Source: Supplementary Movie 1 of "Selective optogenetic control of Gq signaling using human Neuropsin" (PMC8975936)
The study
The authors express hOPN5, a light-sensitive G protein coupled receptor described as responding to UV light, in HEK cells, cardiomyocytes, mouse hearts and smooth muscle, and test which G protein signalling it engages when illuminated.

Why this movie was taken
It is a representative recording from the light-sensitivity test. Polyclonal HEK cells expressing hOPN5 (probably the eYFP fusion line) are loaded with X-Rhod-1-AM, a red-shifted calcium dye whose fluorescence rises with cytosolic calcium. Signal is in fire colour code, blue to yellow with increasing fluorescence. It is a single panel. Brief UV pulses (385 nm, 100 ms) are given at stepwise increasing intensity; cyan dots in the top left corner mark them. The legend says five pulses but lists six values: 0, 0.1, 0.3, 1, 3 and 10 µW/mm². Cells were perfused at 35 °C and imaged through a 20x objective. Playback is 30x real speed; no clock or scale bar is given.

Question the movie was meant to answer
Does calcium in these cells change with UV pulses, and how does any change depend on light intensity?

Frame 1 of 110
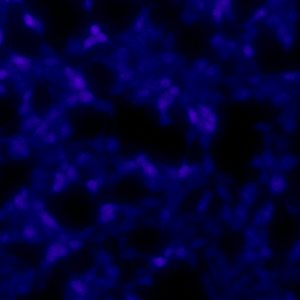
These HEK cells are at rest, with low cytosolic calcium and no sign yet of receptor-driven release. They grow as a patchy, interconnected monolayer with cell-free gaps, and X-Rhod-1 is uniformly dim at the bottom of its scale, with no pulse marker showing. Some single cells and small clusters are modestly brighter. Because the dye reports intensity rather than a ratio, this could reflect greater dye loading or rounded, piled-up cells as easily as higher resting calcium.

Each cell should carry some hOPN5 in its membrane, though a polyclonal population probably varies in how much. In opsins generally, a photon isomerises bound retinal and switches the receptor into its G protein-activating form. If hOPN5 engages Gq, phospholipase Cβ would make IP3, which opens IP3 receptors on the endoplasmic reticulum and releases calcium within seconds; pumps would then clear it. Coupling mainly to Gi would be expected to give little or no such rise.

The stepped UV pulses therefore ask whether a 100 ms flash can trigger this store release, and how much light it takes. Since receptor number and store excitability differ between cells, sensitive cells might respond first and others only at higher intensity, but nothing here yet tests that.

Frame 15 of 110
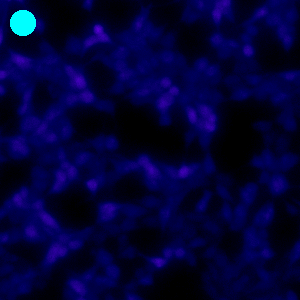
The cells stay at rest through the first marked light steps. The pulse marker appears, clears and returns, yet X-Rhod-1 stays near its starting level across the monolayer, and the cells that were brighter at the outset are the same ones now. No cell flares and no wave passes between neighbours, so nothing here indicates calcium release. That persistence also favours dye loading or cell thickness over spontaneous calcium spiking as the reason some cells look brighter.

If these are the lowest steps, possibly including the zero-light control, the flash probably isomerises too few hOPN5 molecules. Any IP3 made would then be cleared before reaching the level at which IP3 receptors open and calcium feedback amplifies release. The silence is equally what weak or absent Gq coupling would give, so it cannot yet separate the two. The current marker is still showing, so a delayed response to this flash also remains possible.

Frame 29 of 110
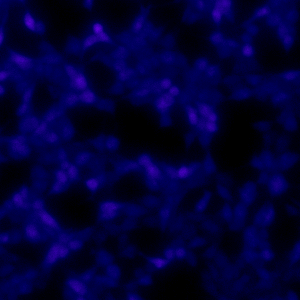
The cells stay at resting calcium through another marked pulse, and the delayed response left open earlier does not appear. After each marker clears, X-Rhod-1 keeps its level in the same bright and dim cells, with no flare or spread to neighbours.

The silence now spans several flashes, so these steps look subthreshold for visible store release. Too few hOPN5 receptors are probably activated, and any IP3 they generate would be broken down before IP3 receptors open together. Small local release could still escape detection at this magnification and display range. Weak Gq coupling remains possible, and only the stronger flashes can separate it from insufficient light.

The quiet stretch is also a useful baseline: neither the imaging light nor the perfusion is setting off visible calcium spikes, so a later rise tied to a pulse would be hard to attribute to spontaneous activity.

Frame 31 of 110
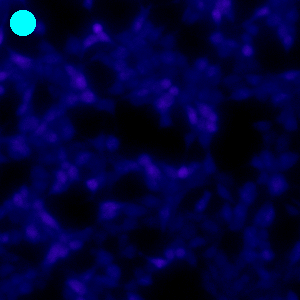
The cells are still at resting calcium as the next light step arrives: the pulse marker has just come on, and X-Rhod-1 stays at its previous level in the same bright and dim cells. The flash itself adds no visible jump in signal, so UV light is not noticeably leaking into the dye channel, and a later rise could not easily be dismissed as a flash artefact.

The lack of response in this first marked frame says little about the receptor. Retinal isomerises almost instantly, but in Gq-coupled receptors generally, G protein exchange, phospholipase C activity and IP3 build-up take from a fraction of a second to several seconds before stores open. If this flash activates enough hOPN5, calcium should therefore rise after the marker comes on, probably first in the cells with most receptor or most excitable stores.

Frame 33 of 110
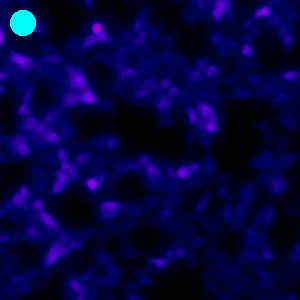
The HEK cells have now begun to release calcium in response to this pulse, the first clear response in the movie. X-Rhod-1 is unchanged when the marker appears, rises slightly in the next frame and more strongly in this one, while the marker is still on. That lag fits a cascade building up IP3 and opening stores better than flash leakage, which would be instantaneous. Earlier, weaker pulses probably fell below this threshold.

Separate clusters brighten together across cell-free gaps, with no wave spreading from one origin, so many cells are probably responding to their own activated hOPN5. The response is uneven: many cells in one half of the field rise, while much of the opposite lower region stays near rest, perhaps because of receptor level, store excitability or uneven light. Dye loading may exaggerate the rise in already bright cells.

This makes very weak phospholipase C coupling less likely. Gq is the simplest route, but Gβγ from Gi can also activate phospholipase Cβ, and calcium alone cannot distinguish them.

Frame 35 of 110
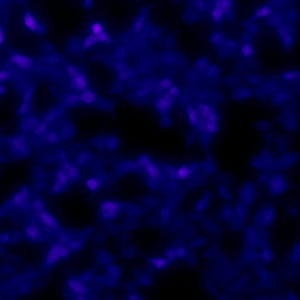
The responding HEK cells are now clearing their calcium, so this pulse produced a brief transient rather than a lasting rise. X-Rhod-1 falls most steeply in the first frame after its peak, to about 30% of the average rise, and then to about 10%. The marker has just cleared, but it outlasts the 100 ms flash, so its disappearance is not the moment the light went off. The clusters that rose most fall together, and several approach their pre-pulse level. Cells that were already bright stay relatively bright, as expected if part of their signal is dye loading or thickness.

A falling signal means removal now outpaces release. SERCA pumps are probably refilling the endoplasmic reticulum while plasma membrane pumps export the rest, as IP3 is broken down and its receptors close. Some opsins in this family form a stable light-activated state, so the receptor need not have switched off: desensitisation or loss of IP3 downstream could end the response too.

Reversal argues against UV damage or a permanent dye change. No wave continues into the quiet lower region, so release did not become self-propagating at this intensity.

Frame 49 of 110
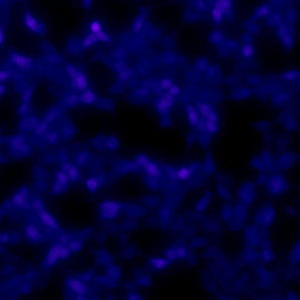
The HEK cells have almost all settled back to resting calcium and stay there. Over this stretch without a pulse, X-Rhod-1 holds steady at a low level with the same bright and dim cells as before, and no late wave reaches the quiet lower region.

One cell departs from this. The small rounded cell sitting on a triangular group near the upper edge first returns to rest, then begins a slow second rise from about frame 46 and is roughly a quarter brighter by frame 49. The triangular group beneath it does not follow, and the cell keeps its size, so a slow calcium rise in this one cell is more likely than compaction, though a focus change cannot be excluded.

For the population, most clearance was over soon after the flash, without the visible calcium oscillations that sustained IP3 production often drives in other cells. IP3 has probably fallen back below the level needed to open its receptors. If hOPN5 does remain in a stable active state, its output must be too weak or too desensitised to keep calcium visibly raised in most cells.

The endoplasmic reticulum is probably refilling during this pause, though a cytosolic dye cannot show that.

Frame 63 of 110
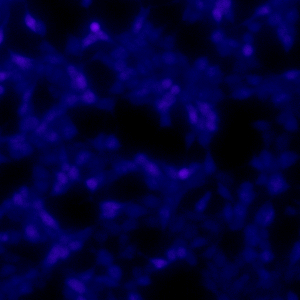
The HEK cells remain at resting calcium as a population, with no pulse marked and no wave between neighbours, but the small rounded cell on the triangular group completes a slow rise of its own. Its X-Rhod-1 signal climbs to about one and a half times its resting level, stays high from about frame 52 to 60, and is falling by frame 63, while the cells beneath it stay flat. This is much slower than the light-evoked transient and follows no flash, so it is probably spontaneous or delayed signalling in one cell, although a small focus change could contribute.

Elsewhere the earlier transient has left no visible after-response, which suggests that leak and removal of calcium are balanced again. Any store-operated entry is too small, or too well matched by the pumps, to raise the cytosolic signal visibly. The absence of a marked downward drift also argues against substantial dye loss or bleaching, which could shrink later responses.

Mammalian OPN5 forms a stable, blue-absorbing state after UV and reverts under orange light (PMC3197025). The light that excites a red-shifted dye such as X-Rhod-1 might therefore reset some receptors between pulses. Whether these have reverted, remain active but uncoupled, or signal below threshold cannot be told from calcium at rest.

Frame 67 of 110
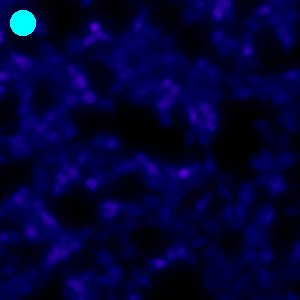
The HEK cells are still at resting calcium as the next pulse arrives. X-Rhod-1 holds the same level in the same bright and dim cells up to and including the first frame with the marker showing, so no cell began releasing calcium before the light came on. As at the previous step, there is no immediate jump, and that response became visible only after the marker had appeared. This frame probably falls in the same lag, while any newly activated hOPN5 is still engaging G protein and phospholipase C.

The cells therefore start this step from a baseline close to the one before the first response. If this flash is stronger, as the protocol implies, faster IP3 production should shorten the lag, enlarge the rise and perhaps recruit the quiet lower region. A weaker rise would instead suggest desensitised receptors, partly emptied stores or fewer receptors left in the UV-absorbing state.

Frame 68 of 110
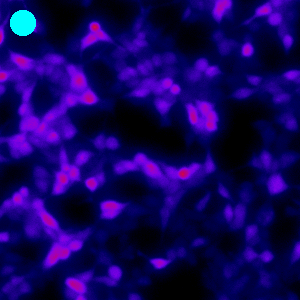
The HEK cells have switched abruptly to strong calcium release, one frame after the marker appeared. X-Rhod-1 jumps across most of the monolayer, whereas the previous response rose only slightly at this stage. If this flash is stronger, as the protocol implies, more activated hOPN5 would build up IP3 faster, bringing IP3 receptors to threshold sooner. Calcium feedback on those receptors probably steepens the rise.

Clusters separated by cell-free gaps brighten together, so cells are probably responding to their own receptors rather than to a travelling wave. Recruitment now reaches parts of the lower region, but remains patchy. Some cells that started as bright as responders barely change, so dye loading alone cannot explain the pattern; low receptor expression or less excitable stores are likely reasons. These unresponsive cells and the still-dark gaps also argue against flash leakage.

The earlier transient has therefore not left the population strongly desensitised or its stores badly depleted.

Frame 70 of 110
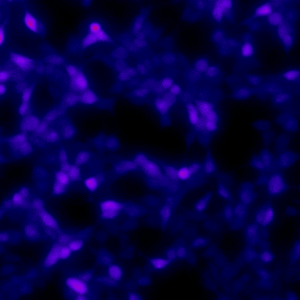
The HEK cells have passed the peak of this release and are now clearing calcium quickly. X-Rhod-1 sags slightly in most responders one frame after the jump, then drops steeply to about a third of its average rise. At the previous step it was still rising in the third marked frame, so this transient peaks sooner, as expected if stronger light builds IP3 faster.

Not every cell keeps the same time. While most begin to decline, a few scattered cells rise in frame 69: one in the upper cluster more than doubles for that single frame and is back near rest by the next, and another in the lower region jumps about two and a half-fold before it too falls. Two adjoining rounded cells beside the lower cell-free gap still barely respond. Fewer receptors or less excitable stores probably delay IP3 reaching threshold in some cells and prevent it in others, though calcium or IP3 passing from neighbours could contribute. A bright spindle-shaped cell near the upper edge also comes into view, but the pulse marker covered it until now, so when it opened its stores is unknown.

The near-synchronous fall suggests release shuts off within most cells at once, probably through falling IP3 and calcium inhibition of IP3 receptors, while SERCA and plasma membrane pumps take over.

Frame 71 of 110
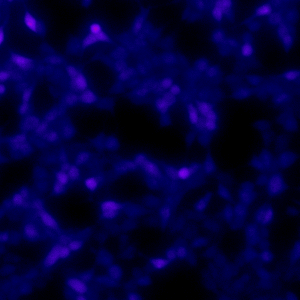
The HEK cells keep clearing calcium, and the slower responders have joined the fall. X-Rhod-1 drops again in nearly all raised cells, leaving about a tenth of the average rise; roughly a fifth of cells are still clearly above rest, against about three quarters one frame earlier. Rounded and oval cells in the lower clusters, still clearly raised a frame ago, have dimmed sharply. The late cell of the upper cluster is already back at rest. Late opening therefore did not become sustained release, and once calcium falls in these cells it does so quickly, so they probably differed from the rest mainly in when their stores opened.

The spindle-shaped cell near the upper edge and the small rounded cell on the triangular group are falling too, but remain brighter than their neighbours. Both are strongly stained at rest, so some of that signal may be dye loading rather than calcium still to be cleared.

Separate clusters decline in parallel and no new cell is recruited, which fits each cell pumping down its own calcium as IP3-driven release wanes. SERCA probably does much of this, but the dye cannot separate it from export across the plasma membrane.

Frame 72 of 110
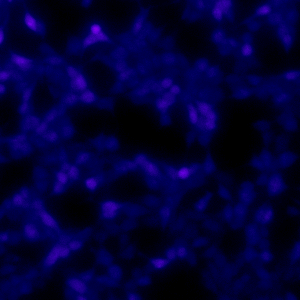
The HEK cells are in the slow tail of calcium clearance. X-Rhod-1 falls only slightly more across the monolayer, far less than in the preceding frames, and few cells are still clearly above rest. The decline is clearest in the spindle-shaped cell near the upper edge, in the rounded cell on the triangular group and in a few cells of the lower clusters, while many others barely change. No cell rises again, so the delayed responders have not begun a second round of release.

This slowing is what pumps would produce as their substrate runs low: SERCA and plasma membrane pumps generally work more slowly as cytosolic calcium approaches rest. Calcium unbinding from the dye and from the cell's own buffers, or handed back by mitochondria, could also stretch the tail, as could a little remaining IP3-driven release. The fast-then-slow shape repeats that of the first response, so the larger release has not visibly overwhelmed the cells' removal machinery.

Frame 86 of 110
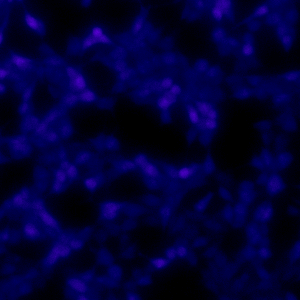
The HEK cells have finished clearing the larger calcium release and almost all are back at a steady resting level. X-Rhod-1 slips a little further in the cells that were slowest to empty, including the spindle-shaped cell near the upper edge, then holds. The cells that still look brighter are mostly those that were brighter before any response, as dye loading or thickness would predict.

One small rounded cell at the end of the chain bordering the central cell-free gap is an exception. After clearing the evoked release, it rises again by about a fifth, peaking near frame 76, and returns within a few frames, with a weaker bump around frame 81. No pulse is marked and neighbours do not follow, so this is probably a small calcium spike of its own, perhaps from remaining IP3 or store excitability.

For the population, stronger activation of hOPN5 has produced a larger release but still a single transient, without synchronised oscillations or a lasting plateau. IP3 has probably dropped below the level that opens its receptors in most cells, and any store-operated calcium entry during refilling must be small or matched by the pumps. The return to baseline also argues that this flash did not visibly injure the cells.

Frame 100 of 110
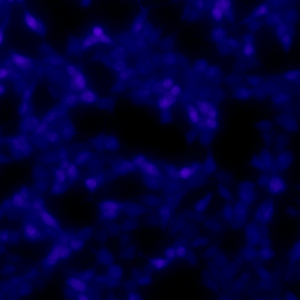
The HEK cells stay at resting calcium, with no pulse marked, no cell flaring and no wave between neighbours. X-Rhod-1 holds the same level in nearly the same bright and dim cells, so the larger release has led to no delayed oscillation and no slow climb in resting calcium across the population.

One cell at the edge of the quieter lower region is a mild exception: it becomes rounder, more compact and slightly brighter, gradually over the whole interval. This is far slower than the light-evoked rises, and its neighbours do not follow. It is probably rounding up, which thickens the cell and concentrates dye along the light path, perhaps before division or from loosening attachment. A small, slow calcium rise in this cell cannot be excluded, because the dye is not ratiometric.

For the rest, the steady baseline gives any further pulse a clean start.

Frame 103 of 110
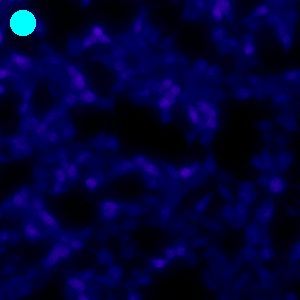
The HEK cells are still at resting calcium as another pulse arrives. X-Rhod-1 holds the same level in the same bright and dim cells through the first frame with the marker, as at the previous two steps, so no cell was already releasing calcium when this flash came. The rounded cell beside the quieter lower region does not visibly brighten further, which gives no support for an accelerating calcium rise there.

Newly activated hOPN5 is probably engaging G protein and phospholipase C now, with IP3 still short of what the stores need to open. At the last step most cells crossed that threshold within one frame, so any further shortening of the lag may be too fast to see here. The more telling signs will be a larger release and recruitment of slow or silent cells. A similar response would suggest that G protein signalling or releasable store calcium is near its limit, while a smaller one would point to desensitisation or fewer UV-absorbing receptors.

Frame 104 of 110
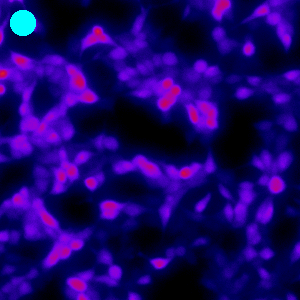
The HEK cells release calcium again, strongly and almost together, within one frame of the marker appearing. X-Rhod-1 roughly triples in the typical cell, including dim cells that were barely distinguishable before. The average rise is already about 40% larger than the jump at the previous step, so release has grown again rather than reached its ceiling, as expected if the flash is stronger. The lag is no longer than one frame, so hOPN5 still drives the cascade quickly after two earlier responses. This argues against severe desensitisation, badly depleted stores or a shortage of UV-absorbing receptors.

Recruitment is broad, and the lower region, the least responsive at the first response, now rises about as much as the rest. Some cells there still brighten only faintly. Two adjoining rounded cells, which also barely responded to the previous pulse, stay nearly unchanged while a close neighbour surges; as their dye was visible beforehand, they probably lack enough receptor or releasable calcium, or are simply slower. The rounded cell at the edge of that region flares strongly, so its earlier change did not mean it had lost its stores or signalling.

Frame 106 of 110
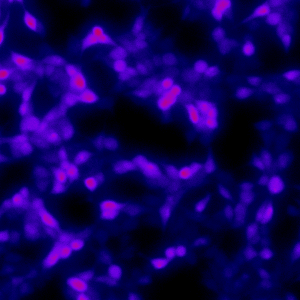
The HEK cells have passed the peak of this release and are now clearing calcium, but some open their stores late. X-Rhod-1 sags slightly in most responders one frame after the jump, then falls clearly. During the sag, the two adjoining rounded cells that had stayed nearly unchanged surge together, as does a cell in the upper cluster, and all three remain raised now. A few others rise more weakly and soon fade. The two rounded cells barely responded to the previous pulse, so this step has both recruited them and shown them to be slow: their IP3 probably now reaches threshold, but late. Their shared timing could reflect sister cells with similar receptor levels, or coupling between them.

Clearance is slower from the start than at the previous step: two frames after the jump, about two thirds of the average rise remains, against about one third then. It is uneven too. Some weak responders nearest the quiet region have dropped far toward rest, while strong ones stay bright, probably because they released more calcium; dye saturation could also mask their early decline. Most cells peaked within one frame, as at the last step, so any shortening of the lag is unresolved.

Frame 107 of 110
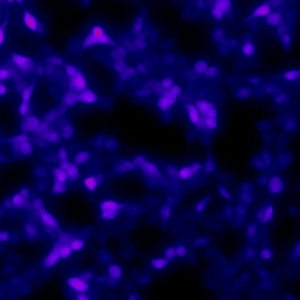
The HEK cells are now in the fast phase of clearance, and the strong responders have joined it. X-Rhod-1 drops steeply in clusters on both sides of the cell-free gaps, some weaker responders are close to rest, and no new cell is recruited. The two rounded late responders are dimming as well, so their late opening did not become sustained release.

Clearance is not equally fast everywhere. A spindle-shaped cell near the upper edge loses little signal, and a rounded cell sitting on a triangular group loses proportionally less than the cells beneath it. Those holding on may have received more IP3, released more calcium or have slower pumps; near-saturated dye could also hide part of their fall. The pulse marker covered the spindle-shaped cell until the previous frame, so it may equally have opened its stores late.

For most cells, removal by SERCA and plasma membrane pumps now clearly outpaces release, probably as IP3 wanes. Even after a third response, clearance begins promptly, with no sign so far that calcium handling is failing.

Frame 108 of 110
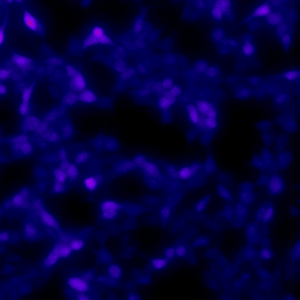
The HEK cells are still actively clearing calcium. X-Rhod-1 falls again in clusters on both sides of the cell-free gaps, while cells already near rest change little and no new cell is recruited. The rounded cell on the triangular group, which had held on, now dims clearly, so its removal was delayed rather than blocked. The spindle-shaped cell loses only a little and stays among the brightest. Slower pumps, longer IP3 production, heavy dye loading or a late start hidden behind the pulse marker could each explain that.

At the same delay after the previous pulse, most cells had already entered the slow tail, whereas here the fall is still obvious in many strong responders: about half of all cells remain clearly above rest, against only a few then. This pulse has therefore raised calcium for longer, probably because more active hOPN5 sustained IP3 or released more store calcium for SERCA and plasma membrane pumps to remove. Pumps slowed after repeated release would look similar, but weak responders reached near-rest promptly, which makes a general pump failure less likely.

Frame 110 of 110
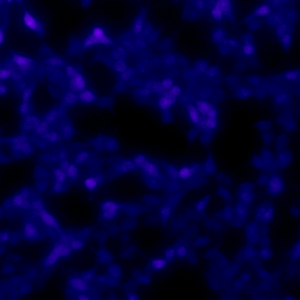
The HEK cells move from fast clearance into the slow tail, and the last strong responders now give up their calcium. X-Rhod-1 falls noticeably in the first frame, most in the rounded and oval cells of the lower clusters, then only slightly in the next. The spindle-shaped cell, the main holdout, now dims clearly in both frames, so heavy dye loading alone cannot explain its earlier brightness. Its calcium was removed late, or released late behind the pulse marker. Some cells have not fully emptied when the movie ends, so a small lasting elevation cannot be excluded.

Across the movie, the first three marked pulses drew no visible response, while each of the last three drew a transient: small and partial, then large and fast, then about 40% larger again and slower to clear. If intensity rose as the protocol implies, hOPN5 drives calcium release in a threshold-like, graded way that has not clearly saturated. That favours phospholipase C signalling, probably through Gq. In 293T cells elsewhere, human OPN5 raised calcium only when Gq-class α subunits were present (PMC10432815). Proof here would still need a Gq inhibitor and cells lacking the receptor.

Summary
HEK cells expressing hOPN5 probably turn a UV flash into store calcium release: activated receptor engages G protein, phospholipase C makes IP3, and IP3 receptors open on the endoplasmic reticulum. X-Rhod-1 reports only the cytosolic calcium; the intermediate steps are inferred. Times are in frames, since no frame interval is given.

Six pulses are marked, starting at frames 6, 13, 19, 31, 67 and 103. Cells stayed at rest through the first three. After the fourth, calcium rose over two frames in about a third of cells, then fell from frame 34. The fifth drew a release more than five times larger on average, in most cells within one frame, mostly cleared by frame 72. The sixth drew a release about 40% larger again by frame 104, with some late responders and slower clearance; some signal remained slightly raised at frame 110.

Separate clusters rose together without a travelling wave, so most cells probably responded to their own receptors. Pumps, probably SERCA and plasma membrane pumps, then restored low calcium between pulses.

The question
Largely answered. Calcium does rise with UV pulses: each of the last three was followed by a transient (frames 31–35, 67–72 and 103–110), from a quiet baseline and with a lag that argues against flash leakage. The first three drew nothing distinguishable from marker-free stretches. Average rises on the display scale stood at roughly 1 : 5 : 8, nearly every cell rose more at each response than at the one before, and clearance was slower after the third. This fits a threshold followed by graded release with no clear ceiling.

Six markers match the six listed values, although the legend says five pulses. If they run in order, the silent ones are 0, 0.1 and 0.3 µW/mm², and responses begin at 1 and grow at 3 and 10. This fits a commentary on the study that gives robust activation at 1 µW/mm² (PMC9663387), but the pulses themselves are unlabelled.

Pulse order and intensity rise together, there is one recording, and the dye is not ratiometric. Without receptor-free cells or inhibitors, neither hOPN5 dependence nor Gq coupling is shown here. In 293T cells elsewhere, human OPN5 needed Gq-class α subunits to raise calcium (PMC10432815).

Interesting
1. Two adjoining rounded cells barely responded to the fifth pulse, then opened their stores late but together after the sixth (frames 104–106). They could be sisters with similar receptor levels, or coupled by gap junctions; HEK293 cells do express connexins (PMC11346430). The late recruitment is clear; the cause is a guess. Faster imaging, lineage tracking and a gap junction blocker would separate these.

2. Most responses ended as single transients, and later pulses still worked (frames 35–63, 72–100). OPN5 forms a stable photoproduct that orange light reverts (PMC3197025), so signalling may be shut off downstream, by receptor uncoupling, or by the dye's own excitation light. Confidence is high for the pattern, low for the mechanism. Varying the imaging light, arrestin knockout and an IP3 sensor could test it.

3. Two small rounded cells rose without a flash: one slowly, by about half (frames 46–65), another briefly, by about a fifth (frames 74–79). Neighbours did not follow, so these are probably private calcium events rather than light responses, though focus or shape could contribute to the slow one. Confidence is moderate. Recordings without UV and a ratiometric dye would help. A spindle-shaped cell also stayed bright until frames 109–110, but the marker hid its rise, so late opening and slow clearance cannot be told apart.

